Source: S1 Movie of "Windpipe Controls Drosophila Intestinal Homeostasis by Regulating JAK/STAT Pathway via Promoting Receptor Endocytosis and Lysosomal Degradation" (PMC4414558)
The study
The authors examine what Wdp, a single-pass transmembrane protein with leucine-rich repeats, does in JAK/STAT signalling, using fly midgut, imaginal discs and cultured Drosophila S2 cells. Domeless (Dome) is the transmembrane receptor of this pathway.

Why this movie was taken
To follow the receptor over time in live S2 cells with and without added Wdp. Green is Dome-GFP; red, where shown, is the endocytic dye FM4-64 (5 µg/ml for 1 h, then washed and incubated for another 1 h). Wdp itself is not visible. Zeiss LSM780 confocal. Five labelled parts are joined: Parts 1-3, dome-GFP plus wdp; Parts 4-5, dome-GFP alone. Part 1 carries arrowheads A-E chosen by the authors; Part 2 enlarges the places marked B and C; Part 3 adds FM4-64. Part 5 shows a large merge with small Dome-GFP and FM4-64 panels at right. A clock is printed in at least some frames (00:32:30 in the last, probably h:min:s); it may restart between parts. Frame interval and scale are not stated.

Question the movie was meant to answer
Where is Dome-GFP in the cell, how does it move over time, does it overlap with FM4-64, and does any of this differ when Wdp is co-expressed?

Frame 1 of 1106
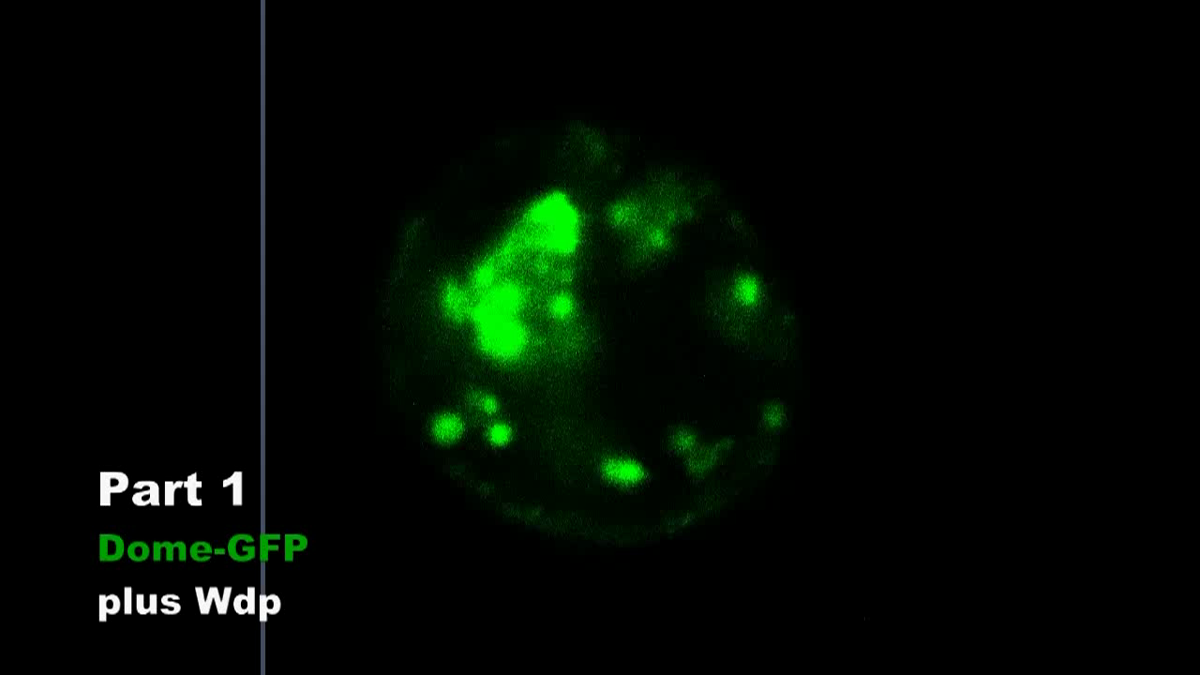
This S2 cell carries Dome-GFP, a tagged form of the receptor that starts JAK/STAT signalling, together with added Wdp, which is itself invisible here. From other work, Dome at the plasma membrane binds Unpaired ligands and activates the kinase Hopscotch, which phosphorylates Stat92E so that it enters the nucleus and switches on target genes. How strongly a cell responds depends partly on how much receptor sits at the surface, set by delivery from the ER and Golgi against endocytosis, followed by recycling or degradation in lysosomes. The experiment asks whether Wdp, another membrane protein, shifts that balance.

At this moment most of the receptor in this optical section is inside the cell. Dome-GFP outlines the plasma membrane only faintly, while separate round bodies lie in the peripheral cytoplasm and much larger, merged-looking accumulations crowd one side. A broad region excludes the receptor, probably the nucleus, though a large vacuole could look similar. The bodies are plausibly endosomes or lysosomes filled by uptake from the surface, but overexpressed receptor held up in the secretory pathway could also look like this. One frame cannot separate these: the direction of movement, FM4-64 overlap and the cells without added Wdp are the needed tests.

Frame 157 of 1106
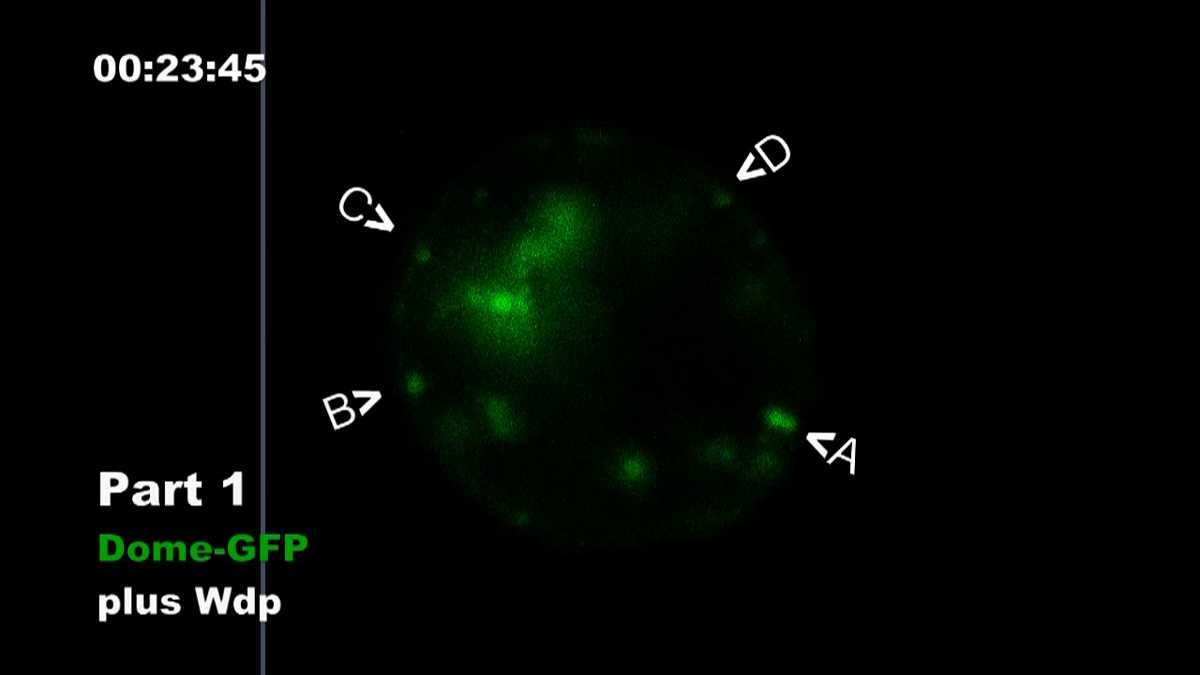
Dome is gathering into small spots at or just beneath the plasma membrane, while the receptor in the deeper compartments loses signal. The spot at A brightens by more than half to about 14 min and elongates, then begins to decline. B and C, not distinct at first, emerge at the cell edge from about 10 min and keep gaining, and a fainter spot marks D. Because these gain signal while the rest of the cell dims, general bleaching cannot explain them, though a small focus shift could contribute.

They are probably receptor clustering into endocytic pits or early endosomes. Secretory vesicles arriving at the membrane would look similar, and none has yet clearly travelled inward.

Deeper, part of the loss is stepwise. In the group of round bodies nearest B, one falls to under a third of its signal within about 20 s soon after 5:00, leaving a dim body in the same place; its neighbours drop in smaller steps at about 9 and 13 min. Bodies elsewhere do not change in these steps, so neither bleaching nor a focus shift of the whole cell explains them. Acid quenching of GFP, rupture, or a bright vesicle leaving the plane could. The large accumulation and other bodies fade gradually, where bleaching and focus drift remain plausible, so this does not show an effect of Wdp.

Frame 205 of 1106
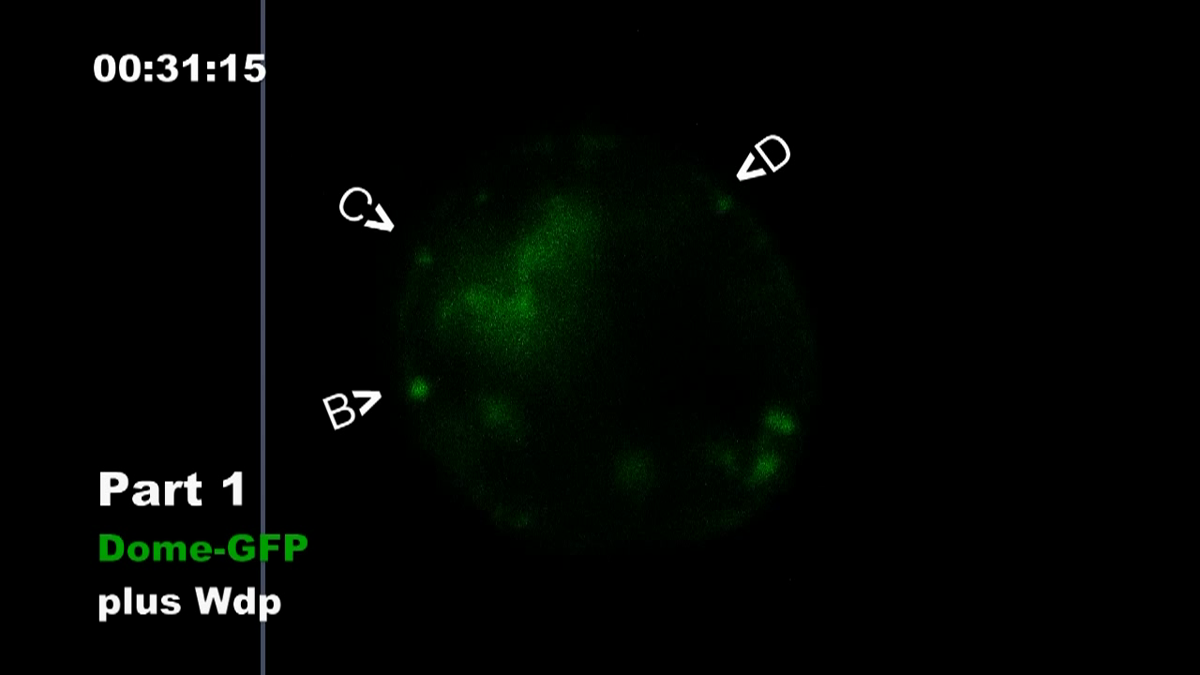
Dome stays concentrated in the small spots at the cell edge while the deeper receptor keeps losing signal, so the peripheral clusters look like lasting structures. B keeps brightening, and C and D persist faintly. Each shifts only slightly, about as much as the whole cell drifts, so inward transport is still not shown. In cultured mammalian cells, single clathrin-coated pits last about a minute and flat clathrin plaques about four to five minutes on average (PMC2731173). B and C have lasted about 20 min, so they are more likely early endosomes held near the cortex, or stable receptor clusters where vesicles repeatedly form.

Just inside A, a neighbouring body brightens steadily, by about 60%, as A falls by about 40%. It may be gaining receptor, perhaps from A by vesicle fusion, but no transfer is visible and it could be rising into focus.

Two more deep compartments lose signal in single steps of about 20 s. A bright focus in the large accumulation falls to about half at 27:30, and an elongated body near B halves shortly before 30:00. A, its neighbour and B hardly change in either step, so bleaching or a focus shift of the whole cell cannot be the cause. A compartment leaving the plane, rupturing or having its GFP quenched by acid could be.

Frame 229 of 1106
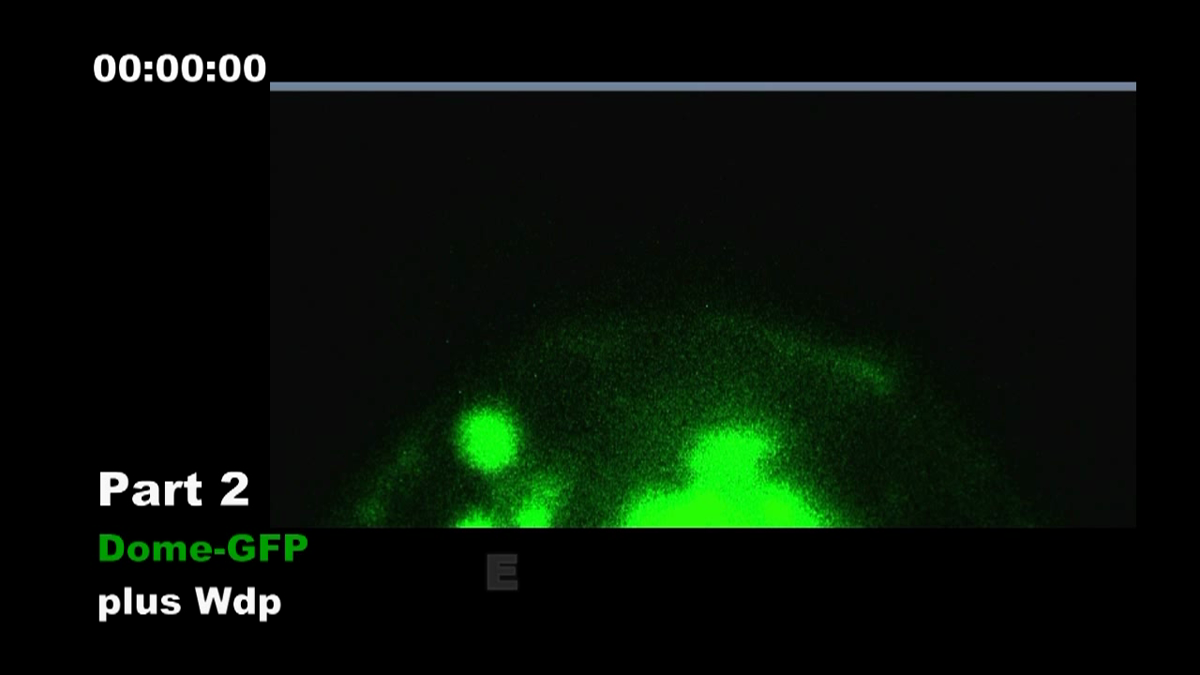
Dome changes little in the last time step of Part 1, to 32:30. B stays compact just beneath the membrane, C and D remain faint, and none moves inward. Receptor therefore accumulated and persisted at the cortex in this cell, without visible delivery to the deeper compartments.

Part 2 restarts at 0:00, apparently with the same edge of the cell enlarged, turned and brightened, so its stronger signal is not newly made receptor. With weak signal now visible, Dome lines the plasma membrane as a thin, uneven layer, including a brighter stretch that could be receptor-rich membrane or a fold. No compact spots like B or C are evident there yet. This surface pool could supply them by local clustering and endocytosis, although vesicles delivered from inside remain possible.

Most receptor is still in a large round body near the cortex and the deeper accumulation, both overexposed here, so their relative content cannot be judged. The test is whether spots grow from the membrane and then detach inward.

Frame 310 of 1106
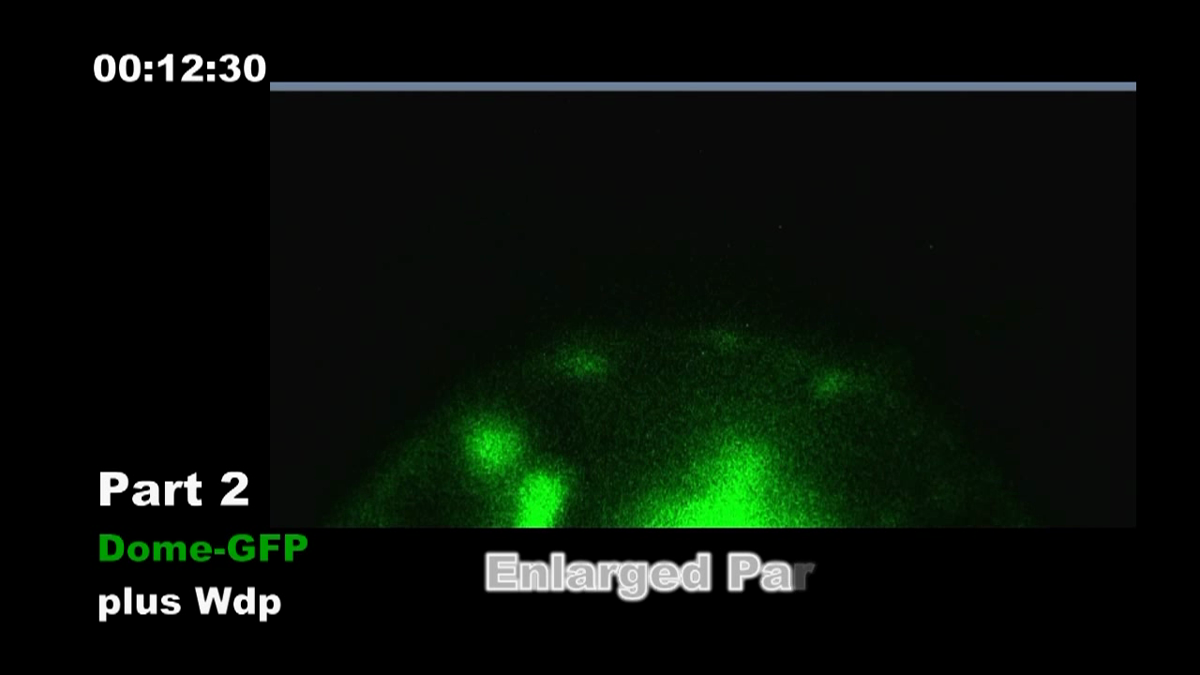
Dome at the cell edge is condensing from a thin membrane layer into separate spots. The long receptor-rich stretch is still continuous at 6:15, shortens from its outer end from about 7:30 and is a compact spot by 12:30. On the side nearer the round body, a diffuse patch sharpens over the same period, and a weaker spot appears between them. These probably include B and C, matching their emergence at about 10 min in Part 1.

Because a spot forms where membrane receptor already lay, gathering of surface Dome for endocytosis now seems likelier than arrival of secretory vesicles. The spots also sit slightly deeper than the original layer, but the visible edge recedes too, so detachment is unproven. A membrane fold leaving focus could likewise shrink to a spot.

Deeper, the round body fades gradually. A third body beside it, at the limit of the enlarged area, is gone by 6:15, matching the sudden loss seen in Part 1, and the elongated neighbour then stands out more clearly. No transfer between these bodies is visible.

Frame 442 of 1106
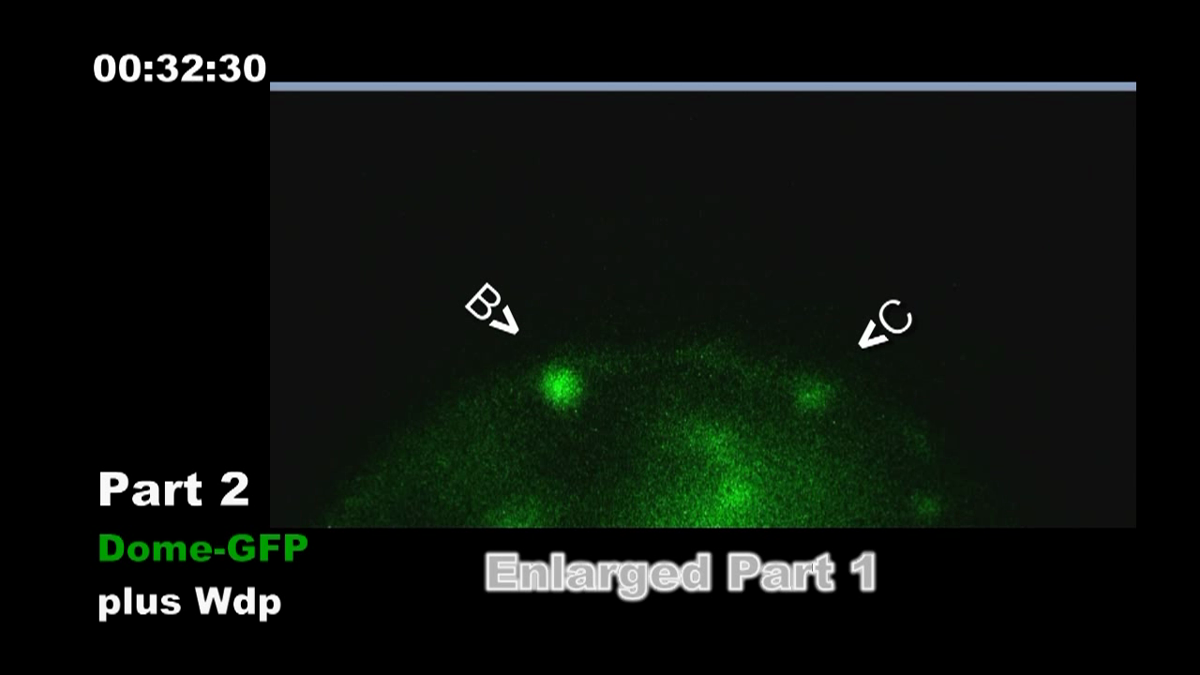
Dome keeps accumulating in B, which changes from a diffuse, elongated patch into a round body more than twice as bright by 32:30, while C stays compact, gains modestly to about 25 min and then dims slightly. Both have now lasted about 20 min, and the arrowheads confirm that C arose from the receptor-rich stretch and B from the patch nearer the round body. B lies just beneath a faint membrane line, but its distance from the edge does not measurably change once the cell's drift is removed, and C moves with the edge. So receptor is being concentrated at the cortex rather than carried inward. B is probably a growing early endosome fed by surface receptor, though vesicles from inside or rising focus could add signal.

Another faint spot appears farther round the edge by 22:30 and persists. Deeper in, the elongated compartment loses much of its signal in one step at about 13:45 and then drifts away from the edge, out of the enlarged area. The round body fades away gradually by 30:00 and the large accumulation dims. No transfer from these compartments to B is visible. Bleaching or focus drift could still explain the slower losses, but not the sudden one.

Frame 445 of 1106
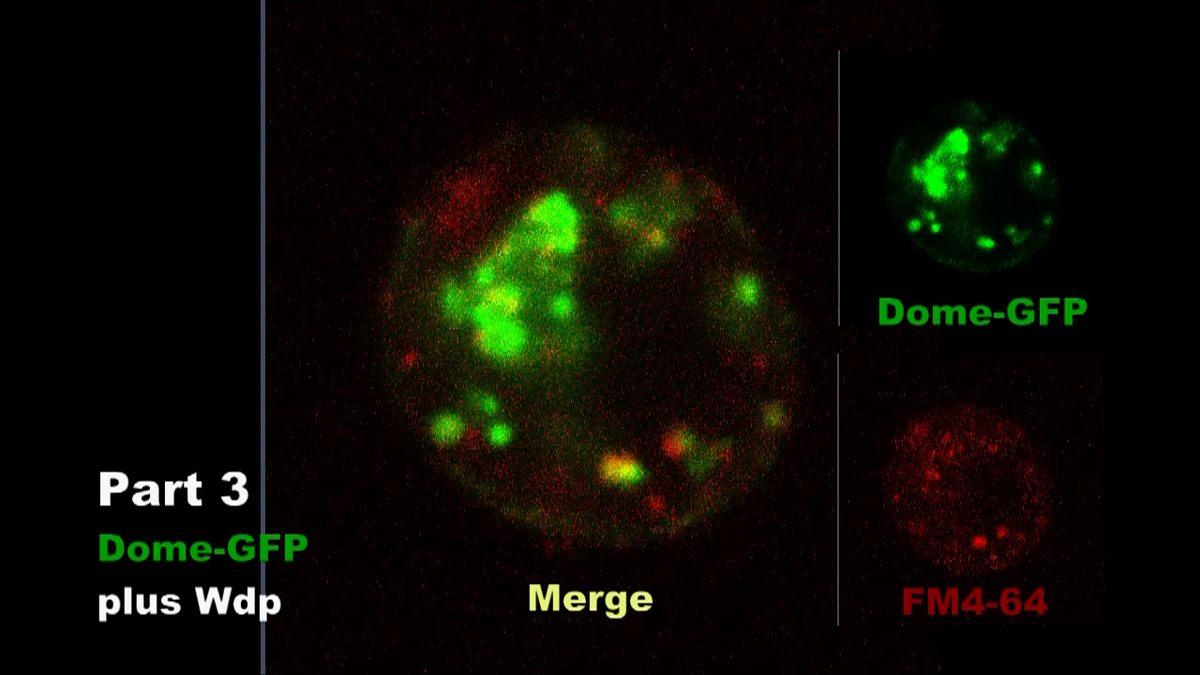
Part 3 tests whether Dome's compartments lie on the endocytic route. The Dome bodies have the same arrangement as at the start of Part 1, so this is the same Wdp-expressing cell replayed with the dye added, and the differences from the end of Part 2 are a cut, not a change over time. FM4-64 inserts into the plasma membrane and enters by endocytosis, so after a 1 h chase it should mainly mark late endosomes and lysosomes.

Dome overlaps the dye only partly. The brightest FM4-64 body near the cell edge shares signal with a Dome body but is offset from it, and a neighbouring pair is similar. These could be endosomes with separate domains, touching compartments, or vesicles that moved between channel scans. Parts of the large Dome accumulation also carry dye, so some of that receptor probably lies in endocytic compartments. Several Dome bodies show little dye; they may be secretory, or endosomes formed after the wash.

Both signals avoid the broad clear region, and no dye-rich rim surrounds it, favouring a nucleus over a vacuole. Any effect of Wdp still awaits Parts 4-5.

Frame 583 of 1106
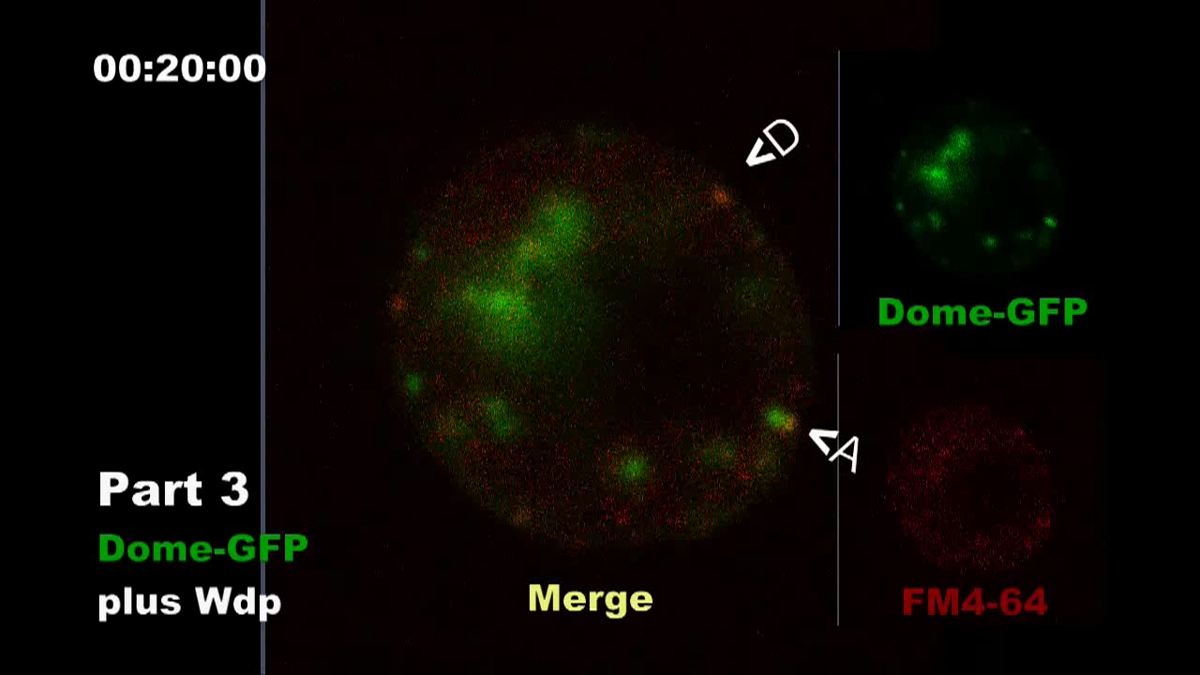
Dome and FM4-64 are accumulating together in two cortical structures, while dye fades from most of the cell. A starts as a dim spot with nearly coincident Dome and dye; both brighten to about 14 min, and by about 10 min they have separated, with a Dome-rich side facing inward and a dye-rich side facing the membrane. That arrangement persists to 20:00. D gains dye, and a little Dome, with the two signals coincident. Because D shows no offset and the offset in the dye-bright deeper body runs in another direction, channel misalignment is unlikely. A is probably an endosome forming separate domains, or two docked endosomes. No dye is left outside, so their gain must come from membrane already internalised, or from bodies rising into focus.

Small Dome spots also emerge along the edge beside the large accumulation, at the places marked B and C in Part 1, while the deeper compartments dim and blur. The deeper body loses dye before Dome; this may be bleaching or focus drift rather than sorting. The sudden losses among the round bodies recur here at the same times as in Part 1, as expected of a replay.

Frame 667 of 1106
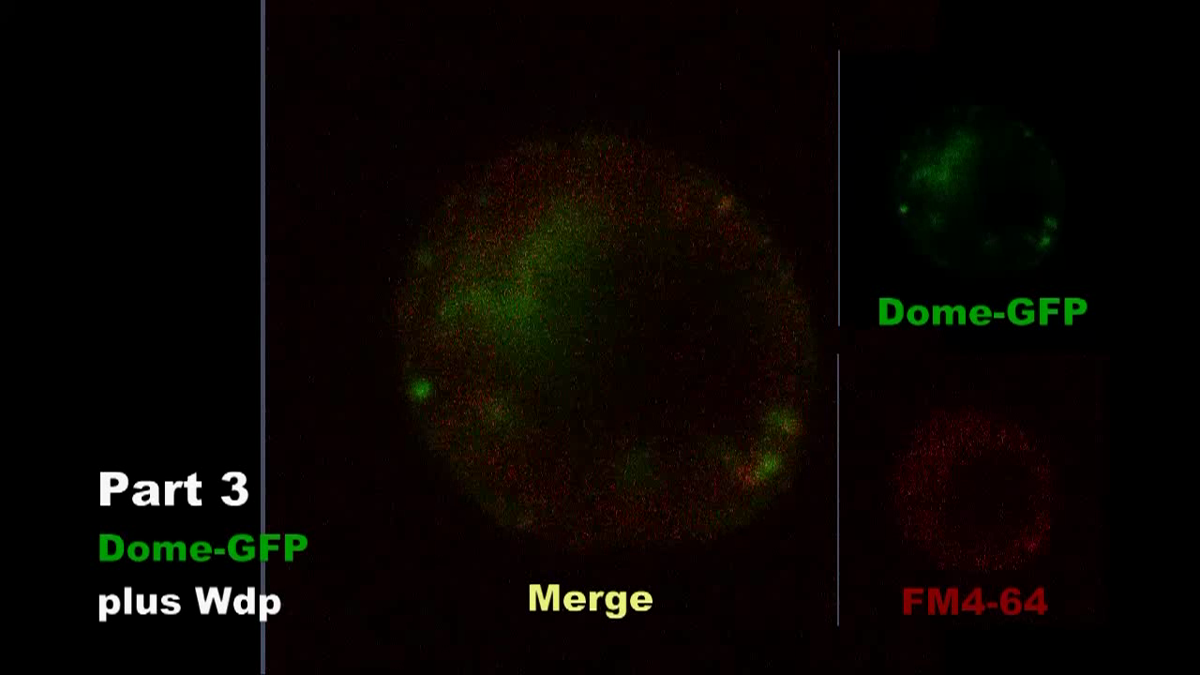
Dome keeps building up in selected cortical compartments while A loses both Dome and dye. The neighbouring body just inside the edge gradually gains Dome and FM4-64 and is brighter than A in Dome by the end. Its dye lies to one side along the cell edge and slightly inward, whereas A's faces the membrane, so the neighbour too is probably an endosome with separate domains, or two docked ones. Receptor could pass between them by fusion, but neither visibly moves to the other.

The bright focus in the large accumulation loses a third or more of its signal in one step at about 27:30. A, its neighbour, B and D do not jump at that moment, so the cause is local to that compartment rather than a focus shift of the whole cell. It could have left the plane, ruptured or been quenched by acid; degradation is possible but not shown.

B grows rounder and brighter with almost no dye. It could have formed from surface receptor after the dye was washed out, or be secretory. D stays dye-rich and receptor-poor.

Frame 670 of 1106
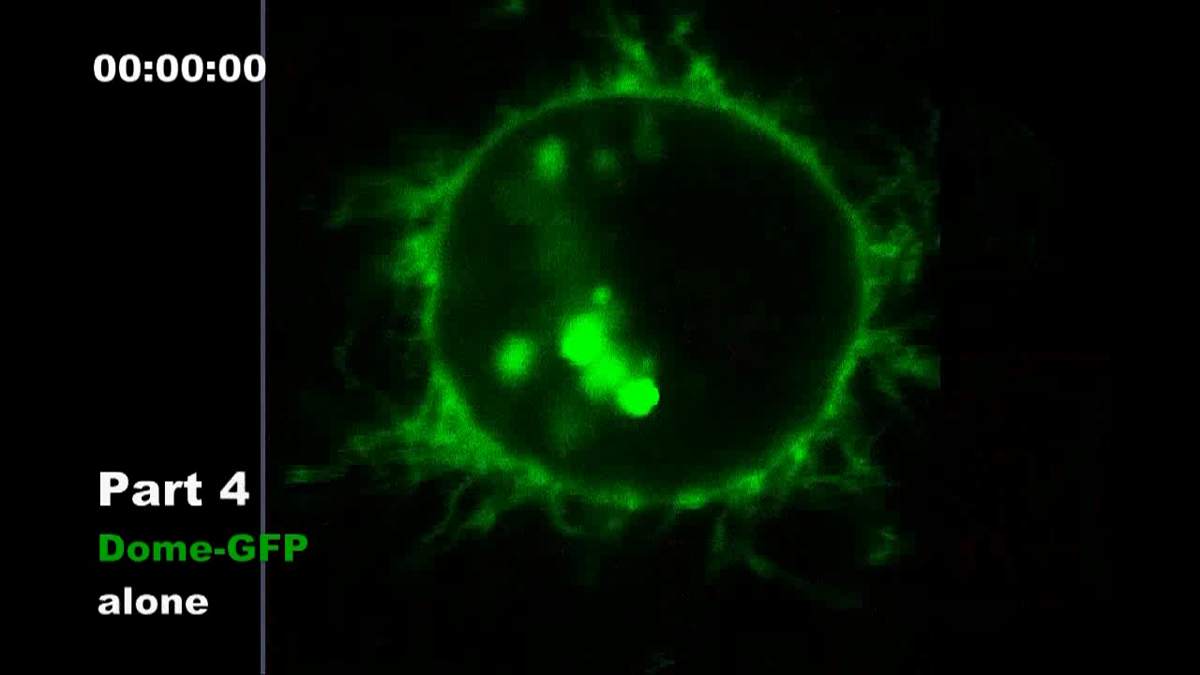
Without added Wdp, much more of the Dome is at the cell surface. Part 4 starts at 0:00 with a different cell, so the contrast is between cells, not a change over time. Dome now lines the whole plasma membrane continuously and extends into many thin surface projections, probably filopodia or membrane ruffles, whereas the Wdp-expressing cell had only a faint outline. Receptor here would be exposed to Unpaired ligands, so if Wdp shifts Dome inward, it could limit JAK/STAT signalling.

Dome also fills several round bodies, including a bright cluster beside the clear, probably nuclear, region. Such internal compartments therefore do not require added Wdp, although S2 cells may make some of their own. The cluster is overexposed, so the ratio of surface to internal receptor cannot be measured.

More endocytosis, less recycling or poorer delivery with Wdp could each explain the contrast, as could different expression levels or imaging settings. Whether this surface layer stays continuous or gathers into cortical spots is the next test.

